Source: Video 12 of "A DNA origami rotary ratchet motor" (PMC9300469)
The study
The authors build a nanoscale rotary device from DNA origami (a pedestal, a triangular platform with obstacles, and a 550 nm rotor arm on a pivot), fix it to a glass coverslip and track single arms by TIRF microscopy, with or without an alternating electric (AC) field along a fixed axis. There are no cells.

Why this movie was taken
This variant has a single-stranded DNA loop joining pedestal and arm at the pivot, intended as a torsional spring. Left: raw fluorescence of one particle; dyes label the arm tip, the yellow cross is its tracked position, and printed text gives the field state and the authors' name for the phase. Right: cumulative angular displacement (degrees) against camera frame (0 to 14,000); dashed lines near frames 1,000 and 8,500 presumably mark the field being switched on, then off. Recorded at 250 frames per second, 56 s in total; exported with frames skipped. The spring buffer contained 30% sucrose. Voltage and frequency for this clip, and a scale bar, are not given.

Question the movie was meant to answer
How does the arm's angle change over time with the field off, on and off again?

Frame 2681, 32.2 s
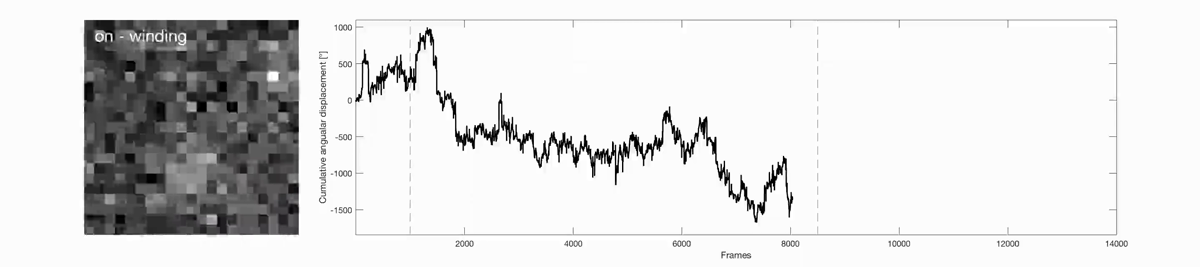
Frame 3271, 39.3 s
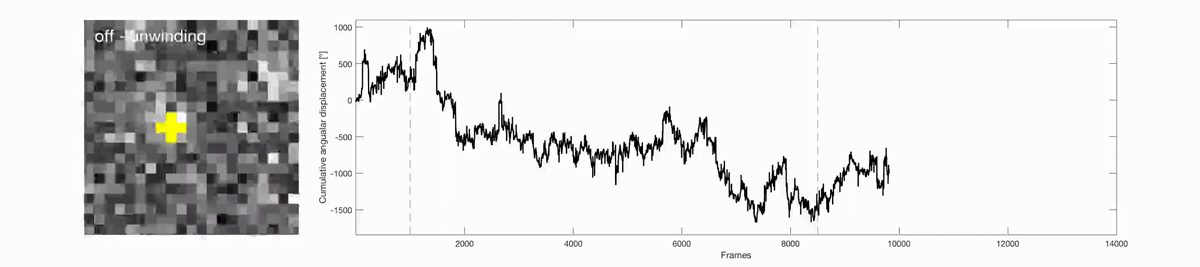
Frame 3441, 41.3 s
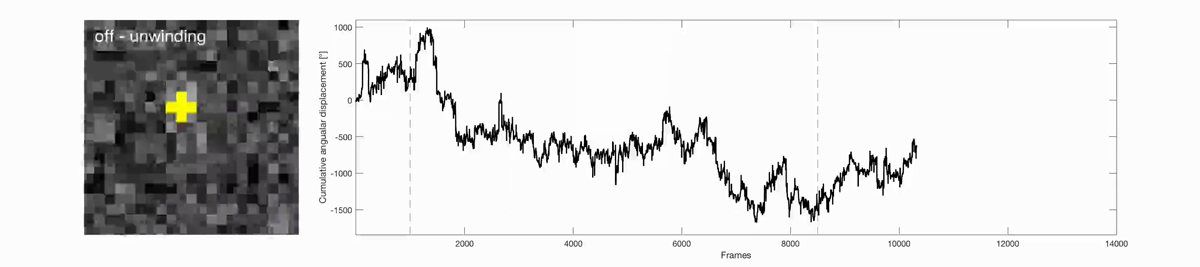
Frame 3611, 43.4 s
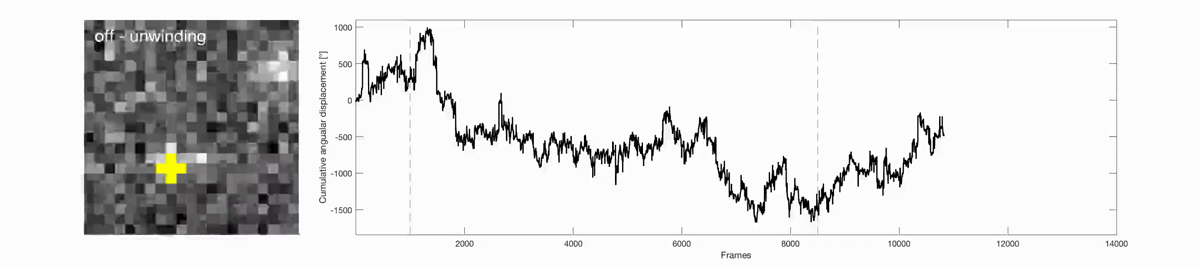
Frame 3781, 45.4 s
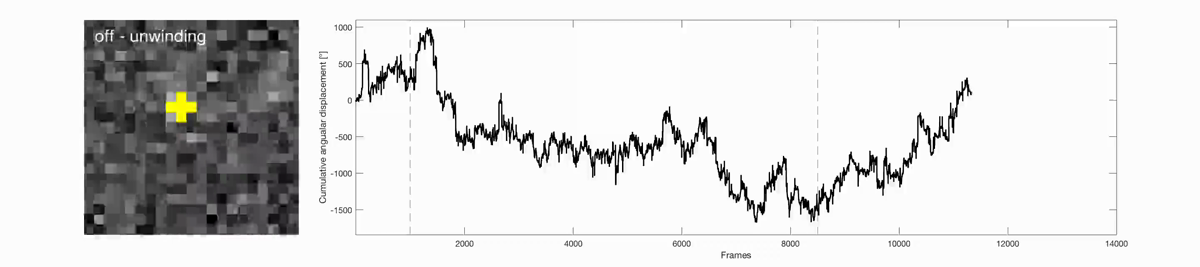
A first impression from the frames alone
The arm stalls while still wound, yet stays mobile over about 1.5 turns, which a simple soft spring does not predict. Seen: after switch-off the arm gains about 850° in 2.6 s. It then makes no net progress for about 4 s, while wandering between roughly −700° and −1,250°. It is therefore not pinned at one angle, and obstacles that repeat every turn cannot select this turn count. Inference from the notes' own figures: a late spread of about 200° implies a stiffness near 0.08 kT/rad², and 225° per square-root second implies a diffusion constant near 8 rad²/s. Together they give a relaxation time of about 1.6 s. At −950° the loop should then pull with about 1.7 kT/rad, or roughly 10 kT per turn, driving hundreds of degrees per second. A mobile stall and an 11 s return do not fit. Options are a loop tension that is flat or has a second rest state here (strand wrapped on or snagged at the pivot, transient base pairing or stacking), a much weaker spring with a resting spread not yet at equilibrium, or counting errors.

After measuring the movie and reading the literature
Pause in unwinding fits ordinary thermal wandering
After the field is switched off, the DNA arm's plotted angle makes no net progress for about four seconds, but a weaker spring plus random thermal rotation predicts such pauses often, and the plotted angle itself drifts away from the arm's tracked position.

What could not be tested comes first: full turns cannot be recounted from the decoded frames, and no ensemble of releases is available. The claims below rest on 3 releases in 2 spring movies.

With the field off, the wound arm should be turned back by its single-stranded loop. The first reader saw it run back, pause for about 4 s while still wandering, then finish, and argued that a soft spring cannot do this.

The pause is in the plot. From -1433° the arm reaches about -760° in 2.5 s, then from frame 9150 to 10050 averages -985° with a slope of -37°/s. Short-lag mobility is unchanged; long-lag mobility is lower, as selection of a flat window would give. Neither of 2 releases in Video 13 pauses for 4 s, though both records are short.

The argument fails on the spring constant. It treated the late 200° spread as equilibrium, but the weak spring predicts 133-499° in that window. All 3 releases together give a relaxation rate of 0.175 /s (0.074-0.27), well below the reader's 0.62. Simulated releases contain a no-progress interval at least as long as the observed 4.3 s in 69% of cases from Video 12's fit and 49% from the joint fit. The result survives removing the pause from the fit (41%) and using only the other movie (32%). It is not robust to every stiffness: at 0.3-0.4 /s and D 4-6 the figure is 1-6%, and Video 13's faster first release allows rates up to 0.54 /s. A linear spring is also barely preferred to constant drift, so the spring constant itself is poorly known.

A second result limits any torque reading of these plots. Tracked cross and plotted angle should differ by a constant, modulo 360°. In Video 8 at low drive they do, even through a half-turn flip. In 2 of 2 spring movies the difference wanders through full circles; simulated perfect counting shows no wander. Video 8 also loses constancy once its arm moves, so this is not specific to the spring. Losing motion across missed detections reproduces the pattern, and jump rejection might; the cause is untested, since the Methods state no rule. The error within the pause is small (median 18°), but over the release it may reach hundreds of degrees.

The paper plots this trace in Fig. 4g without discussing the pause. A snagged or multi-stable loop is not excluded, but nothing here requires it. Recounted raw localisations over many releases would settle it.

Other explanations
1. Counting error creates or reshapes the pause: contributor likely, sole cause about 0.07. For: offset drifts in 2 of 2 spring movies; dropping motion across missed detections (6.3% of displayed frames lack a cross) gives coherence 0.36-0.44 (observed 0.32) and a 45° offset step as seen. Rejecting jumps above 90° gives 0.41-0.64, above 45° 0.20-0.26, so the rule is not identified. Against: inside the pause cross and trace agree on little net motion, modulo full turns.
2. Loop snag, wrap, base pairing or second rest state: about 0.08. For: not excluded by one release; long-lag diffusion in the pause is low (2.9). Against: short-lag mobility unchanged, no 4-s pause in 2 of 2 Video 13 releases, and none needed statistically.
3. Per-turn obstacles or surface sticking: about 0.04. For: such minima exist (Extended Data Fig. 7 legend only, figure not opened). Against: the trace spans over a turn and spots lie around much of the ring.
4. The reader's spring with a true anomaly: about 0.01. P(rate >= 0.62 /s) is 0 in Video 12 and the joint fit, 0.009 in Video 13's first release. Given that spring, a pause this long would indeed be rare (0.3%).

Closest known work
Nearest, opened: PMC9300469 (source): plots the same trace; what is left is only the statistical reading of the pause and the cross-trace mismatch.
PMC11066961 (opened, passages): DNA rotor; says an earlier joint of two single strands wound until the arm stalled, citing Vogt et al., Nat. Phys. 2023 (molecular torsion springs). Same strand winding; no unwinding pause in the passages read. Vogt et al. was searched for and not found in the open set, so not read; it may already report torque profiles.
PMC4788491 (opened, passages): rotary apparatus with random walks and second-long dwells at docking sites; differs in having fixed sites and no spring.
PMC13579214 (abstract only): magnetic DNA origami rotors; different drive.

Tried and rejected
Fixed lag: coherence peaks near 0. Ring-centre error: best centre gives only 0.32-0.35; Video 13's optimum sat at the edge of the search. Localisation noise: 40° noise still gives 0.69-0.74 under perfect counting. Full-turn slips cannot explain offset drift, since they leave the angle modulo 360° unchanged. Circularity of the pause test: removed by leaving out the pause and by using the other movie. Shared turn count across traces: not seen. Tip readings spike at some dashed lines; the HMM used the final trace instead. Not done: ensemble torque profile, full recount of turns, controls of other loop length or sequence.

